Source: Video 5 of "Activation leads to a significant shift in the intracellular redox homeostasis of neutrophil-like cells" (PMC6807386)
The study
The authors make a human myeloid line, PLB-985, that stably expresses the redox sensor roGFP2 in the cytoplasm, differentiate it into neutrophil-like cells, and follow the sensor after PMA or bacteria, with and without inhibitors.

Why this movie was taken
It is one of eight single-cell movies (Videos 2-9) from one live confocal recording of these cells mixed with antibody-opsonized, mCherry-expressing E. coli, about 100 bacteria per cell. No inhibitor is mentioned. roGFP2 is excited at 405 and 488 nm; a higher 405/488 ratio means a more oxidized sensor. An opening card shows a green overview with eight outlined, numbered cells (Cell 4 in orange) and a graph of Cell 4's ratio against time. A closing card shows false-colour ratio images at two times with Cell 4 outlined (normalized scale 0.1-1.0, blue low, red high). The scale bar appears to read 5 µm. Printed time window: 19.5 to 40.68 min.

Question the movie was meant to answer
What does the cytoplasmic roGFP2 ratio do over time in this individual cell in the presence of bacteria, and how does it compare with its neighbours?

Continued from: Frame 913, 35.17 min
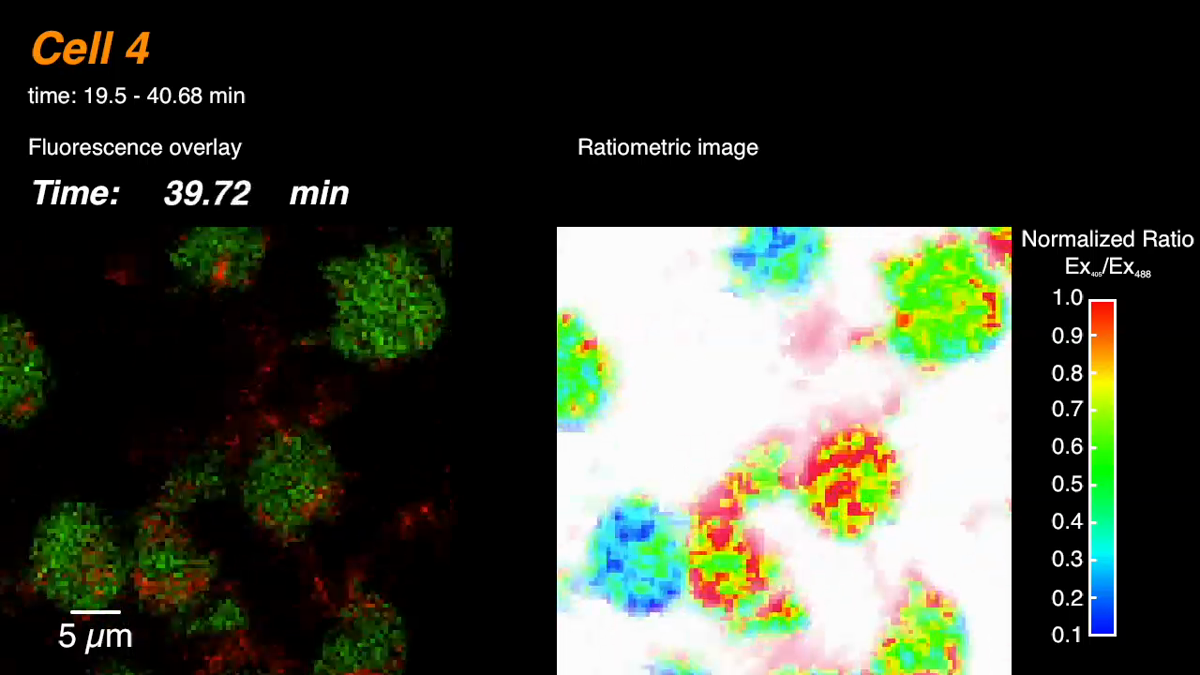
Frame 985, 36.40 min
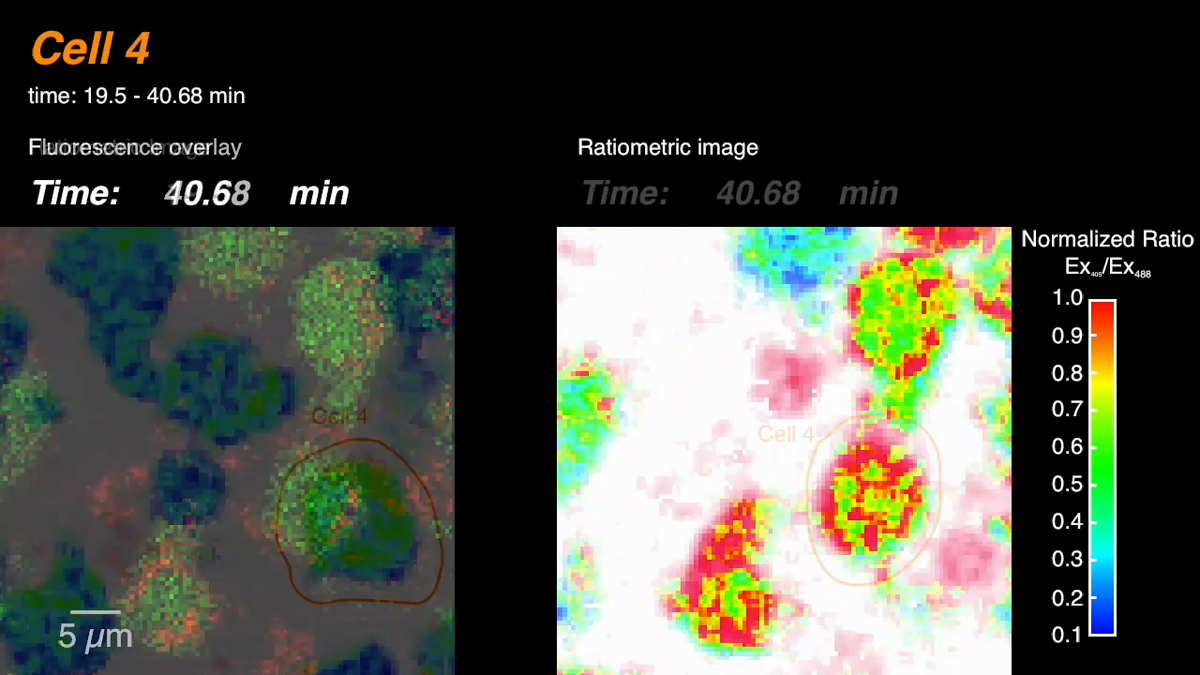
Cell 4 ends the recording strongly oxidized and still rising, with peroxide supply probably still outrunning NADPH-fed glutathione reduction. From 39.72 to 40.68 min on the recording's clock its average climbs from about 0.81 to 0.87, with most points at 0.7-1.0, highest toward its rim, where sensor signal is weak and noisy. No dip appears here; the graph's dip near 40 is the easing noted at 37-39 min, because the graph's time axis runs slightly ahead of the clock. The outline now fading in confirms that the central oxidized cell is Cell 4. The low-ratio cells fading into the overlay belong to the closing comparison, not to a sudden re-reduction.

Cell 4 stays rounded, with mCherry along its right and lower-right margin, consistent with retained phagosomes or bound bacteria. The upper-right neighbour sends a process toward it while its ratio goes from about 0.67 to 0.73, a change small enough for its varying section to explain. The mCherry-bearing lower neighbour is as oxidized as Cell 4, but the uppermost cell remains near 0.35, so oxidation is still not uniform.

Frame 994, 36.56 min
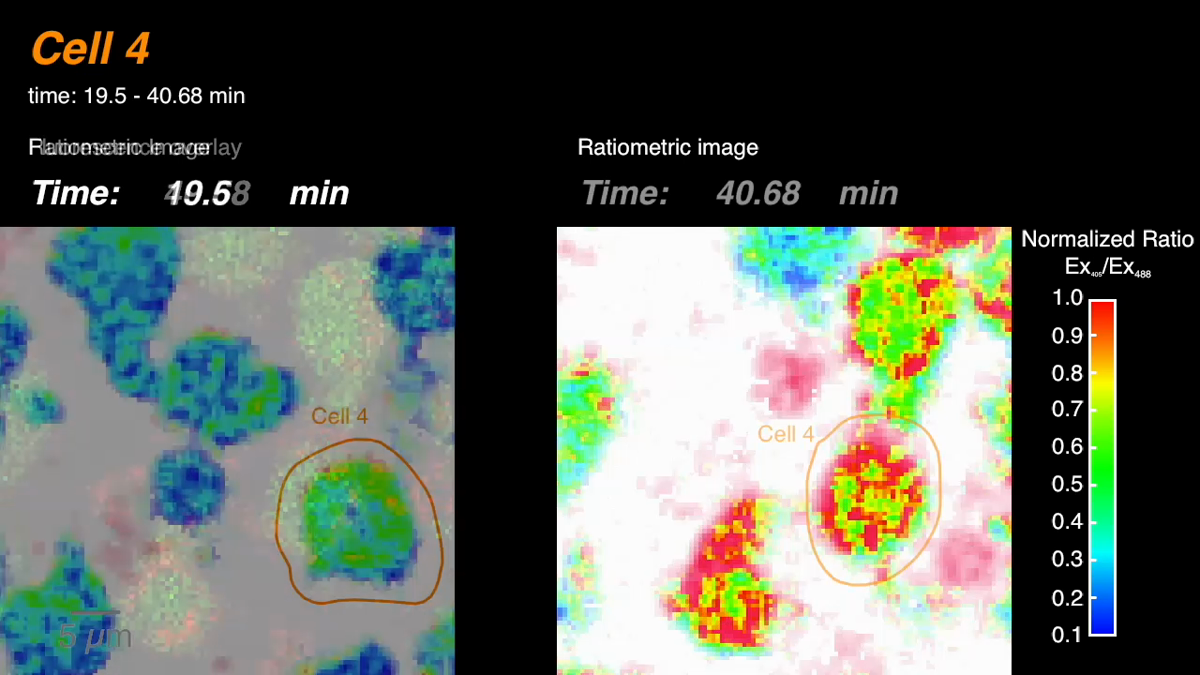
No recording time passes here: the closing comparison brings back the 19.5 min ratio image beside the 40.68 min one, so the low-ratio cells are the starting state and not a re-reduction. Set side by side, the two show the net result. Cell 4 begins with a cytoplasm at about 0.3-0.6, lowest near its centre, and ends at about 0.6-1.0 throughout. The centre has been oxidized too, which fits peroxide shifting the whole cytoplasmic glutathione pool, whatever its point of entry. Two endpoints hide the partial reversals seen between them.

Cell 4 was already the most oxidized cell at the start, when its neighbours were mostly at 0.1-0.3. At the end, at least two nearby cells have reached a similar range, while the uppermost stays at about 0.2-0.4. Cell 4 may simply have responded earlier than some others, but cells moved in and out, so this compares neighbourhoods, not the same neighbours followed over time.

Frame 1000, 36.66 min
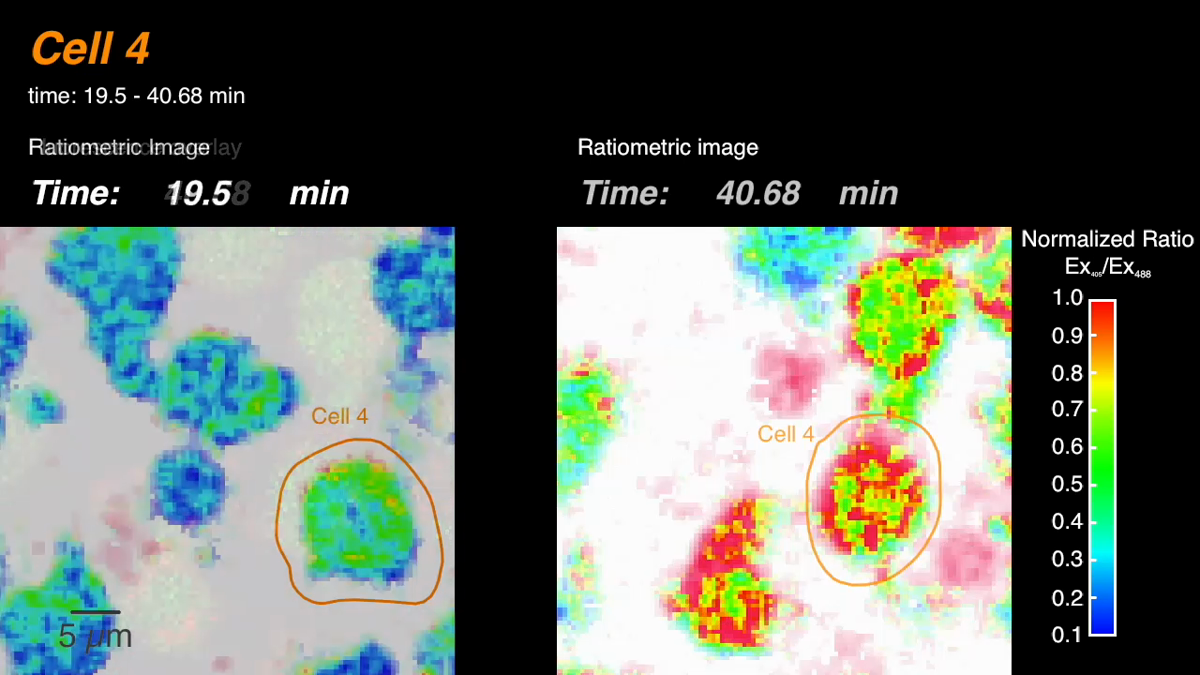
No recording time passes: both clocks stay at 19.5 and 40.68 min, so Cell 4 has not changed and its starting state is only becoming clearer. Its cytoplasm starts mostly at 0.3-0.5, with a lower spot near the centre and a higher upper margin, against 0.1-0.35 in most neighbours. At the end it reads about 0.6-1.0, so the earlier estimate of the net rise holds.

This need not mean that most of the glutathione has been oxidized. In other work, roGFP2 responds to very small rises in oxidized glutathione and then approaches saturation, so a modest imbalance between peroxide supply and NADPH-fed reduction could suffice.

Faint patches with high apparent ratios lie outside the bright cells at both times. The small irregular ones largely coincide with mCherry bacteria, so bacteria do add signal that mimics oxidation and may inflate Cell 4's margin. Its oxidized centre is harder to explain that way. A rounder, cell-sized patch between Cell 4 and the uppermost cell at 40.68 min shows almost no sensor signal, so it is probably a cell containing little or no roGFP2, and its ratio has no redox meaning.

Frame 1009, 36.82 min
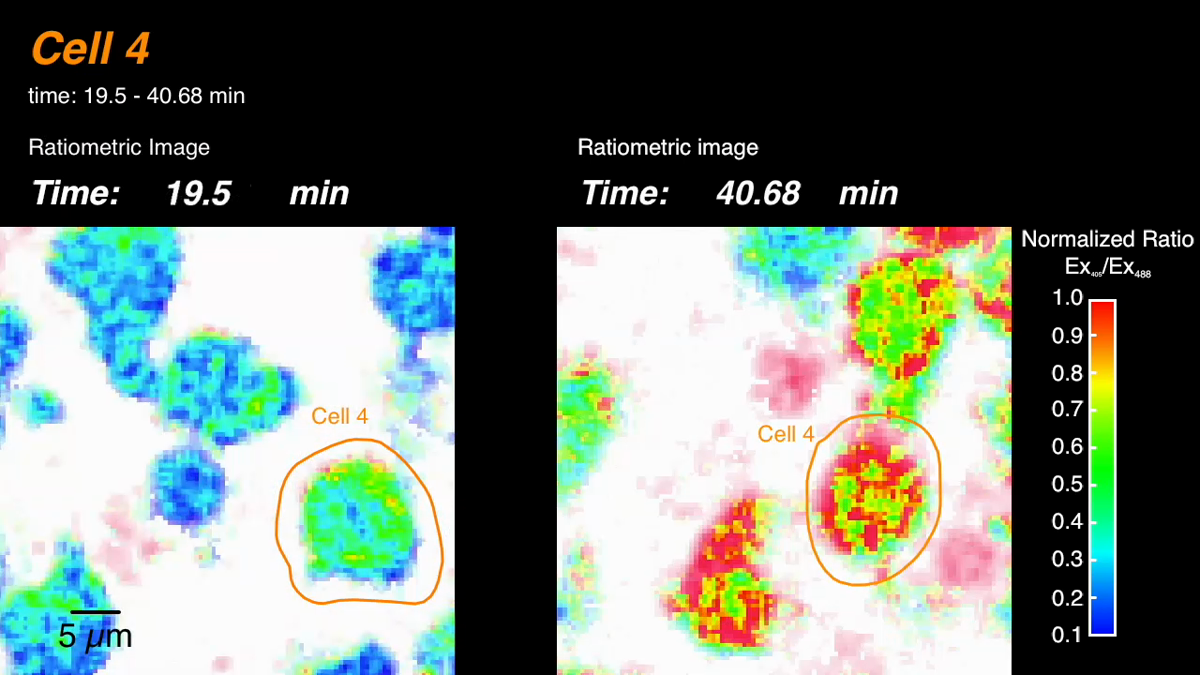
No recording time passes here. The cleared 19.5 min image confirms the starting state: Cell 4's cytoplasm is mostly at 0.35-0.5 with a higher upper margin, while its neighbours are mostly at 0.1-0.35, apart from a raised patch in the nearest larger cell. By 40.68 min Cell 4 reads about 0.6-1.0 throughout.

So Cell 4 became more oxidized overall, in steps with partial recoveries, starting ahead of its neighbours and ending level with some of them. NADPH oxidase peroxide outpacing NADPH-fed glutathione reduction is the likeliest cause, but without an inhibitor or bacteria-free comparison this movie cannot prove it. Light-driven oxidation during repeated 405 nm excitation is another candidate. The uppermost cell's low final ratio argues against a uniform effect, and in the wide view of the same recording one cell is still near 0.2-0.3 after about 90 minutes beside strongly oxidized ones. Weak sensor signal alone is also a poor explanation, because neighbours as dim as Cell 4 span low and high ratios.

The faint high-ratio patches remain after the overlay clears, so they belong to the ratio images and mark mainly bacteria and a cell with almost no sensor.

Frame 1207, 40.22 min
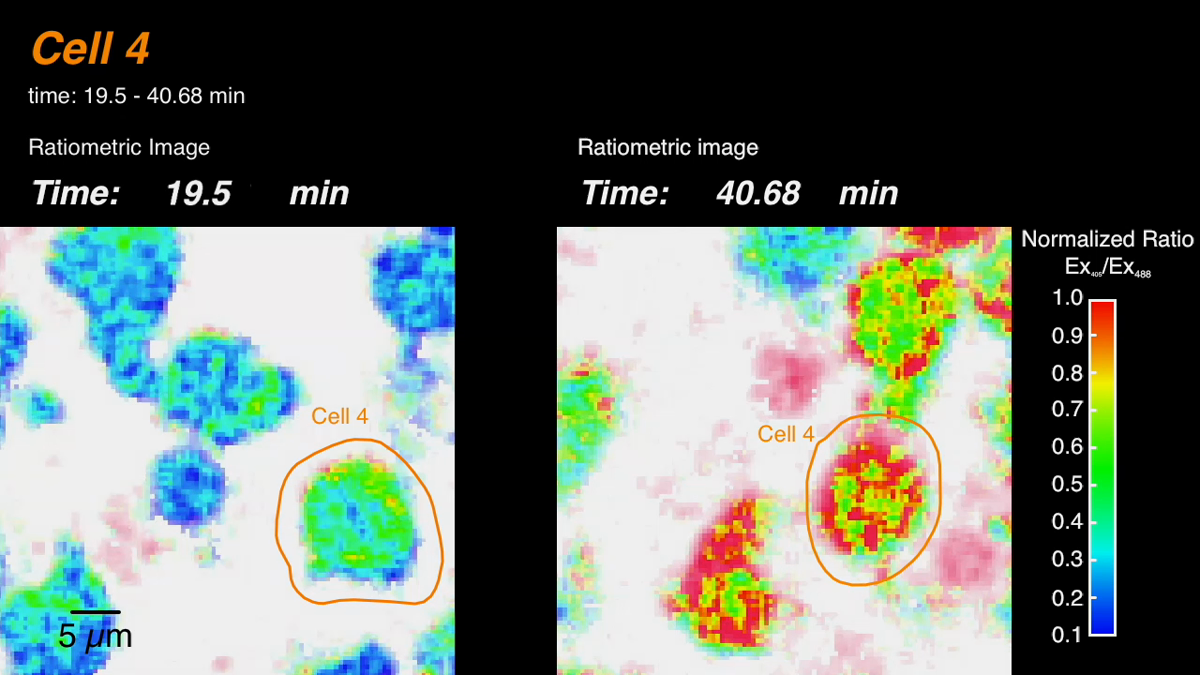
Cell 4's redox state does not change here: both clocks stay at 19.5 and 40.68 min, and every cell keeps its ratio while the closing images begin to fade.

The held comparison shows that the final population is graded rather than split into oxidized and reduced cells. The uppermost cell stays near 0.2-0.4, a cell at the left edge is mostly about 0.4-0.6, and Cell 4 and the lower neighbour are mostly 0.6-1.0. Each cell probably sets its own balance between oxidant supply and NADPH-fed glutathione reduction, although different arrival times or phagocytic loads could give the same spread. "Throughout" was slightly too strong for Cell 4, because scattered central pixels still read about 0.5-0.6. Where its pixels reach the top of the scale, any further oxidation would be hidden, so the image cannot show whether the sensor has reached a plateau.

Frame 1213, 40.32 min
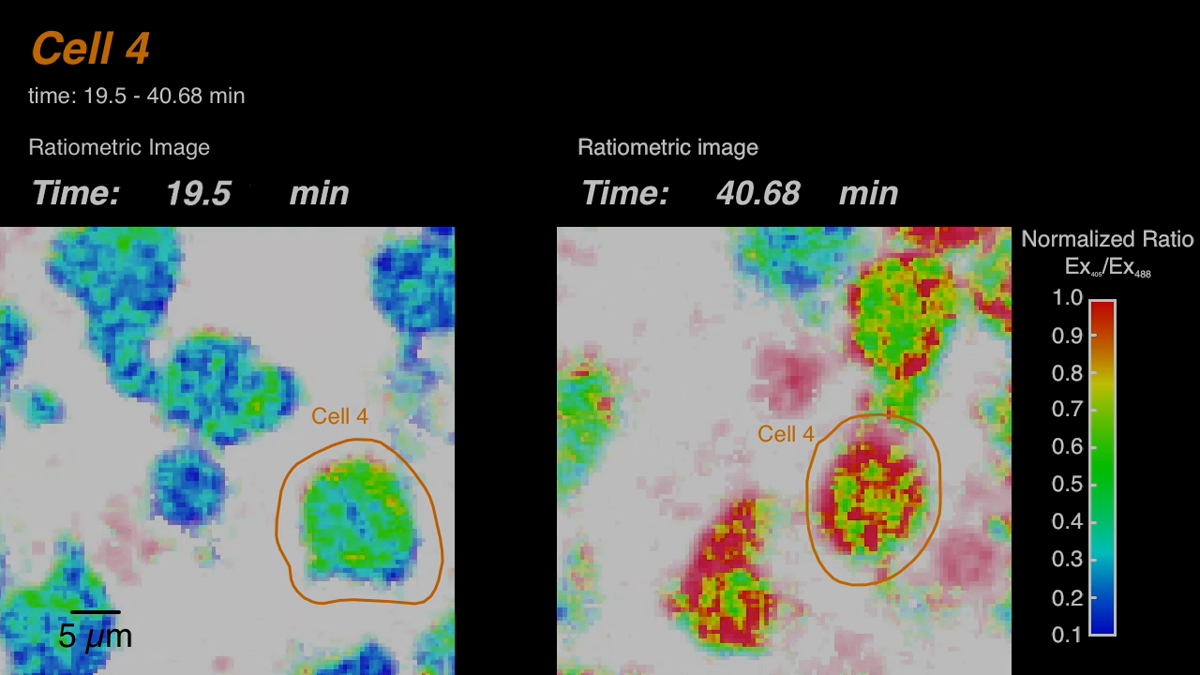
Cell 4 and its neighbours do not change here. Both clocks stay at 19.5 and 40.68 min, and the whole picture darkens evenly as it fades, so the dimming is not sensor loss or re-reduction.

The evidence therefore ends with Cell 4 still oxidized, mostly at 0.6-1.0 after starting mostly at 0.35-0.5. Whether its NADPH-fed glutathione and thioredoxin systems later restore the reduced state, or oxidation persists until the cell dies, lies beyond this recording. Cell 4's compact outline shows no obvious sign of rupture at 40.68 min, so its sensor is probably still reporting from an intact cytoplasm, though one section cannot establish viability. The normalized scale supports comparing cells and times, but without the calibration it does not give the fraction of roGFP2 oxidized or a glutathione potential.

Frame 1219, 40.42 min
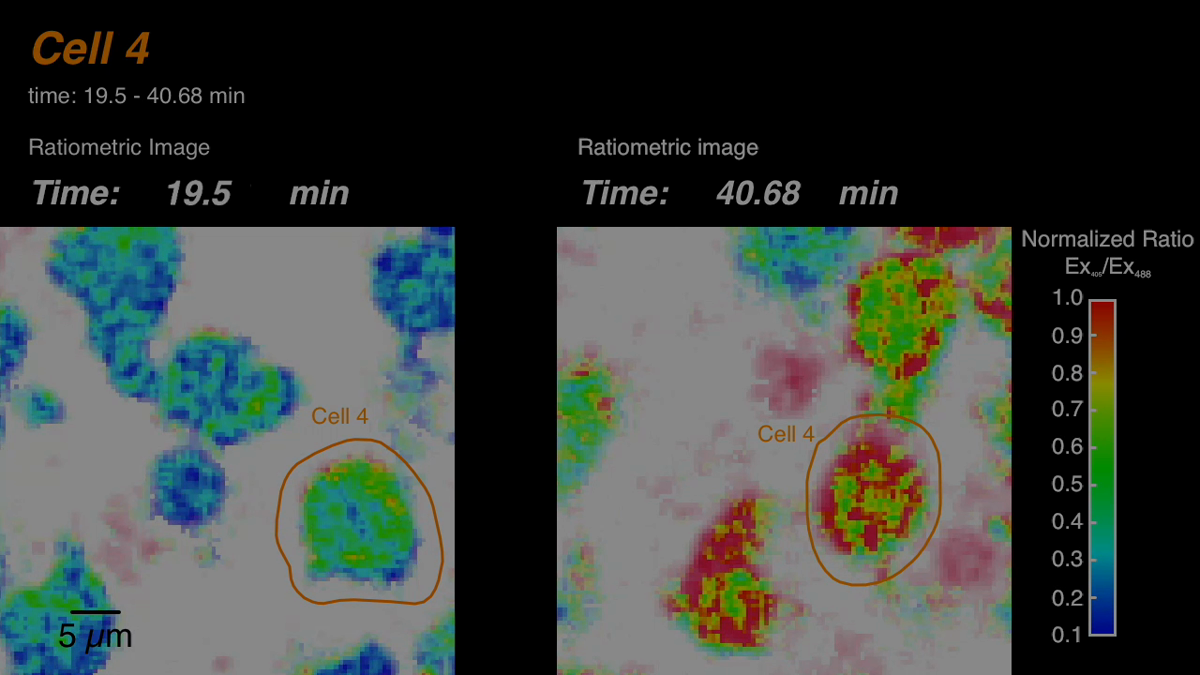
Cell 4 and its neighbours do not change here. Both clocks stay at 19.5 and 40.68 min, and only the display fades, so the cells' final redox state remains as already described.

The held images do bear on how to read the patches within Cell 4. At 40.68 min, points reading about 0.5-0.6 sit directly beside points near 1.0. In other cells, small cytoplasmic proteins and glutathione diffuse across a distance like this within seconds, so such fine differences between adjacent points probably reflect noise from limited sensor signal more than separate redox compartments. The whole-cell shift, from mostly 0.35-0.5 to mostly 0.6-1.0, is the stronger sign that oxidant supply outpaced NADPH-fed reduction across Cell 4's shared cytoplasm, though its source remains untested here.

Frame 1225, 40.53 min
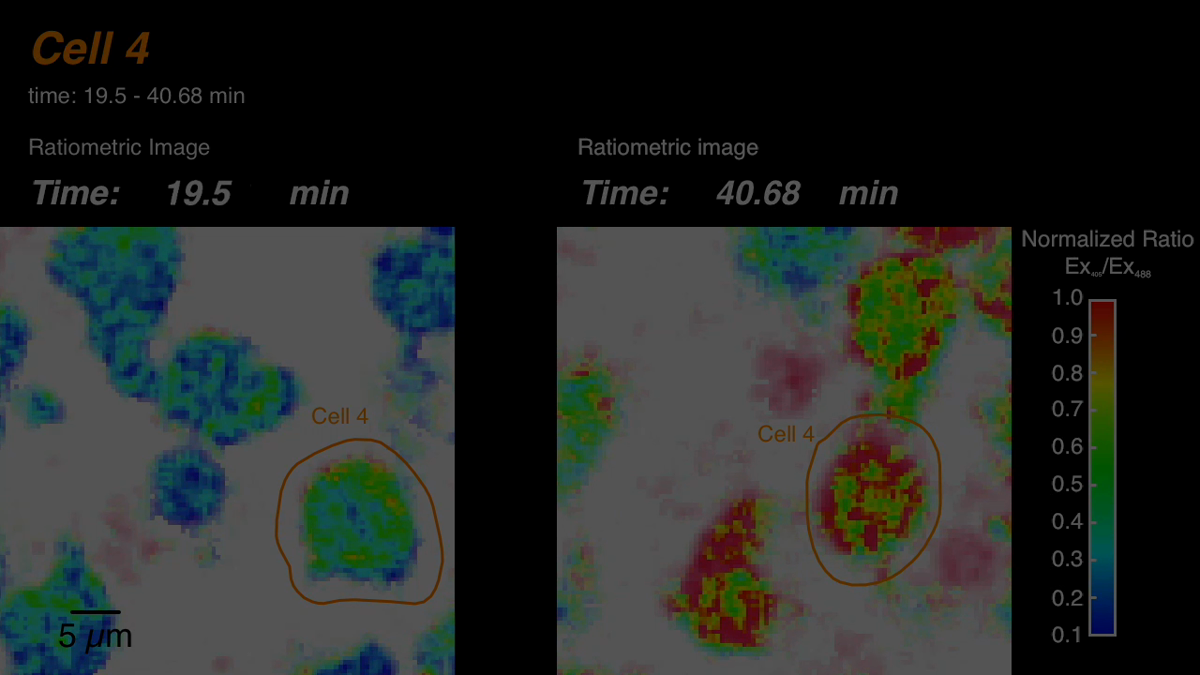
Cell 4 and its neighbours do not change here. Both clocks stay at 19.5 and 40.68 min while the display fades, so the final state is still a mostly oxidized cytoplasm in Cell 4.

The held starting image shows why edge values are a poor guide to where oxidant enters. At 19.5 min both Cell 4 and the nearest larger cell have high ratios along their upper edges and low ones, about 0.1-0.3, along parts of their lower or right edges. Two cells sharing that orientation fit a slight offset between the 405 and 488 nm images, or movement between exposures, better than peroxide entering each cell at the same side. Weak sensor signal does not always raise the ratio either: the thin process of the upper-right cell stays near 0.1-0.3. Cell 4's rise extends into its interior, so edge effects cannot explain it all, and a whole-cytoplasm shift in glutathione balance remains the better reading.

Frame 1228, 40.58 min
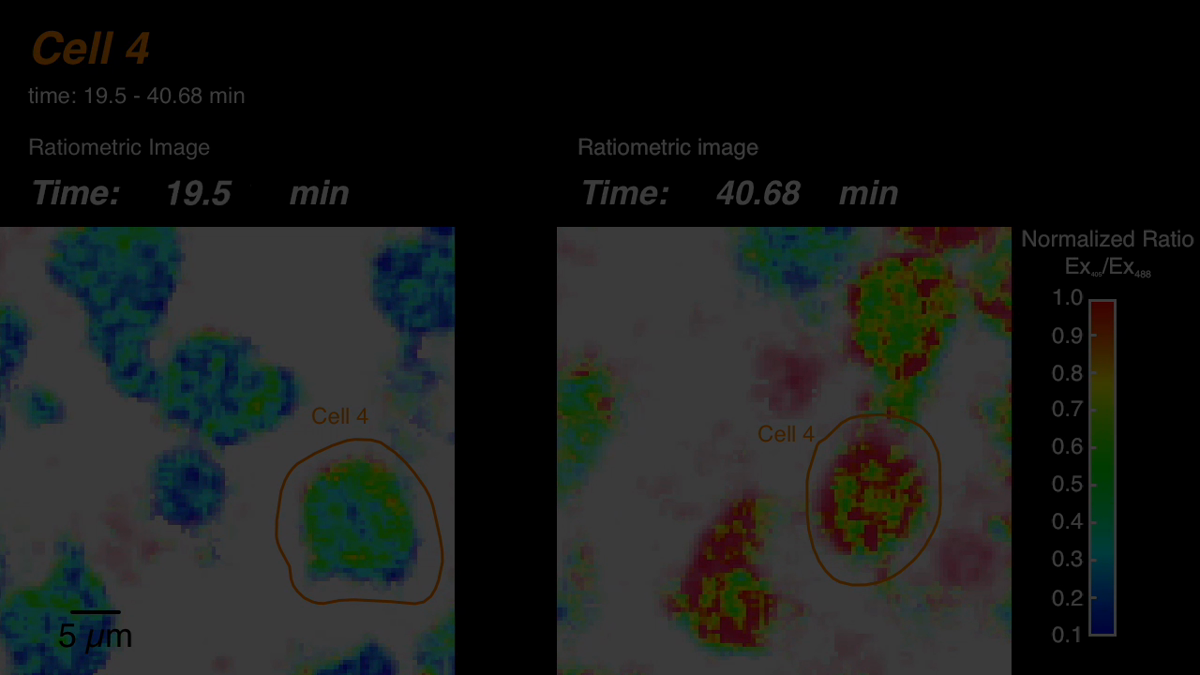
Cell 4 and its neighbours do not change here. Both clocks stay at 19.5 and 40.68 min while the display fades, so Cell 4's final state is still a mostly oxidized cytoplasm at about 0.6-1.0.

The held endpoint shows the same edge pattern as the start, on a higher base. At 40.68 min Cell 4's upper margin reads about 0.95 and its lower-right margin about 0.8, against about 0.85 in the interior, so the one-sided difference expected from an offset between the 405 and 488 nm images is still present. It is harder to see because much of the margin is near the top of the scale. Peroxide entering around the cell surface is therefore not needed to explain the bright rim, although it is not excluded. The interior has risen about as much as the edge, which makes it the safest evidence that oxidant supply exceeded Cell 4's NADPH-fed reducing capacity.

